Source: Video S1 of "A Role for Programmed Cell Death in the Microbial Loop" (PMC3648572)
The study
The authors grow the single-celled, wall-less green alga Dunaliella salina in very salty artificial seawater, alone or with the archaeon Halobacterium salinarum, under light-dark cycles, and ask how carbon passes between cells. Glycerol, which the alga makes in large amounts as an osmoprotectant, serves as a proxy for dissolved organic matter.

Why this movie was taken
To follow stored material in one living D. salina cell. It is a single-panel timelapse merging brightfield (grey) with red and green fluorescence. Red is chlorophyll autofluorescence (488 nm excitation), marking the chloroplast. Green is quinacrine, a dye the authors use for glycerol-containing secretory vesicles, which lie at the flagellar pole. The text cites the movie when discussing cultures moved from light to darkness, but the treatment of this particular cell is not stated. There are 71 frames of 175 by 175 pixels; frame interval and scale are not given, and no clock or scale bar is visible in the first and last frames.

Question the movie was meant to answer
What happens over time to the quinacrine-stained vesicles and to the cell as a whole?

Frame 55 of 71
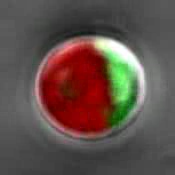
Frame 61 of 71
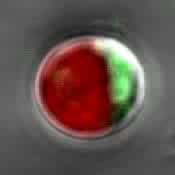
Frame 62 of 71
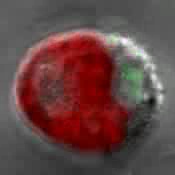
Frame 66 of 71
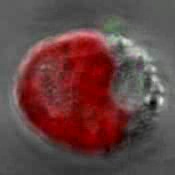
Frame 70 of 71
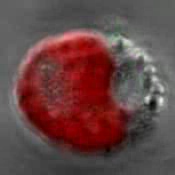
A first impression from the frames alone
The vesicle pool loses label one frame before the surface visibly fails. In frame 61 the flank strip darkens and the crescent's inner edge and upper tip pale, with total label down about 40% (earlier measurement in the notes), while the outline is still round, smooth and refractile. In frame 62 the cell collapses. Quinacrine accumulates in acidic compartments, so a drop inside a sealed cell could mean that vesicle acidity or vesicle membranes fail first, or that salts or protons already cross a leaky plasma membrane. Vesicles could then be part of the cause of lysis, for example through sudden release of osmolyte into the cytoplasm, rather than only its victims. Image texture is refreshed in the same frame and only one frame shows it, so the order is suggestive only.

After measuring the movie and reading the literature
Dye fades one frame before algal cell bursts
In one filmed salt-loving algal cell (1 of 1), about a third of the green dye signal in its storage region disappears in the last frame in which the cell still looks intact, but one compressed frame of one cell cannot show which membrane, if any, had failed first.

First, what cannot be tested: there is one quinacrine-labelled cell and one lysis event, with no membrane-breach dye, raw frames, channel timing or unilluminated control. Which membrane failed first, and whether vesicles cause lysis, stay open.

Dunaliella salina has no wall, so when its surface fails it collapses at once. The first reader proposed that the acidic, quinacrine-stained region at the flagellar pole fails one frame earlier.

The drop is in the pixels (1 of 1 cell). Total green falls 35% between frames 60 and 61; none of the 59 earlier steps is as large, the worst leaving 82%. The flank strip falls from 54 to 13.6 chroma units, where its earlier minimum was 49. The inner margin stays within its earlier range and the tip within noise, so two parts of the description are weaker than written. Edge radius, arc brightness, outline roughness and chlorophyll stay in their normal ranges; area nearly doubles only at frame 62.

Frame 61 is also a codec texture refresh. The three earlier refreshes lose only 6-9% of green and keep a green flank; at frame 61 luma falls with colour, and mixing with frame 62 is negligible. Compression may exaggerate the drop but is unlikely to create it.

A control I added went against me. The loss looks selective for the flank (28% left, against 60% at the tip for equal starting brightness), but 5 of 56 earlier frames were as uneven. The change also fits subtraction of a constant. A display, gain or focus change in green therefore remains a real rival, although its size would be unmatched in this movie.

If dye was truly lost, a weak base escapes when the vesicle membrane fails, when the vesicle loses acidity, or when a leaky plasma membrane upsets the cytoplasm. If green was exposed after brightfield, even the order fails; neither interval nor channel order is in the passages read. Illumination damage is a serious possible cause: acridine orange, a related dye, permeabilises acidic organelles under blue light. Green had also been drifting down since about frame 44.

The paper reports quinacrine loss with death; Figure 1B shows only intact and burst, and Figures 3 and 4 are culture measurements. The one-frame lead is not described. Video S2 cannot test it. The nearest known result is lysosomal leakage before death in human cells; in lace plant, vacuole rupture leads by about 20 minutes.

Verdict: a real one-frame dimming in this file; dye loss before collapse about 40%; vesicles failing first about 15%; causation untested.

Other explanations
1. SEQUENTIAL CHANNEL EXPOSURE (about 0.25). Brightfield was taken first and lysis or leakage had begun when green was exposed. For: channel order is not given in the passages read; lysis is complete by the next frame. Against: residual green keeps the shape of the intact cell. Untested. "Vesicles first" would then be unsupported.
2. DISPLAY OFFSET, FOCUS OR GAIN CHANGE IN GREEN (about 0.20, raised after the control test). For: slope 1.06, offset -33, the same form as ordinary fluctuations (slope 0.98 and 0.97, offset -11 at frames 41 and 47); tip-flank unevenness occurs in 5 of 56 control frames. Against: the size is unmatched, and red and brightfield do not change.
3. COMPRESSION (about 0.10). For: frame 61 is a refresh with coarser texture (chloroplast gradient 3.22 -> 1.87) and visible blocks. Against: 3 of 3 earlier refreshes give only -6 to -9%, and flank luma drops too. It may exaggerate the drop.
4. EXOCYTOSIS with the surface intact (about 0.05), the authors' reading of dye loss. Against: no clear external green at frame 61 (top patch 2.1 against about 1.9 in frames 40-42 and up to 5.8 early on), no outline change.
PHOTODYNAMIC DAMAGE is a possible cause of the leading reading, not a separate outcome: blue light on acridine orange permeabilises acidic organelles. Untested for quinacrine here; as good a cause as programmed death.

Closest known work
NEAREST: PMC10459729 (passages opened): lysosomal permeabilisation often precedes apoptotic or necrotic death, and acridine orange leaks when lysosomes are photo-oxidised at 488 nm. Same: acidic-compartment dye loss before death, and the light confound. Differs: human cells, no osmotic bursting. LEFT AS NEW: only a possible 1-of-1 instance in a wall-less alga.
PMC5658329 (passages opened): acridine orange leaves acidic organelles within seconds under blue light; viability falls by 1 h. Differs: cancer cells, cytoplasmic green rises.
PMC3466136 (passages opened): lace plant programmed death, tonoplast rupture about 20 min before plasma-membrane collapse. Same: inner compartment first. Differs: walled plant cell, filmed directly.
PMC3776935 (passages opened): quinacrine vesicles released by exocytosis, 5.8-7.6% fall in cellular fluorescence for two stimuli. Differs: small loss, regulated secretion rather than lysis.
PMC3648572: the source.
PMC4614855, PMC7464812, PMC8374607 (abstracts only): quinacrine staining depends on acidic organelles. No hit of my Dunaliella and algal searches showed this order in an alga; that is a limited search.

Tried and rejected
Frame blending of 60 and 62: rejected (weight 0.03; frames 46, 53 and 60 give 0.007-0.010). Codec refresh as sole cause: disfavoured by 3 of 3 earlier refreshes. Global dimming: rejected, chlorophyll and arc unchanged. Cell movement: shift under 0.4 px. Saturation: 19% of crescent pixels have G>=250 at frame 60, 5% at frame 61, so core values are compressed. My own claim that flank selectivity argues against a display offset: withdrawn, since 5 of 56 control frames were as uneven. My own reading of slight roughening at frame 61: withdrawn, an indexing slip. External green plume: not distinguishable. Tip paling: within noise; inner-margin paling: within earlier range. Video S2: some cells lose phase brightness before lysis, but survivors pale in the same frames, so it is no specific precursor.

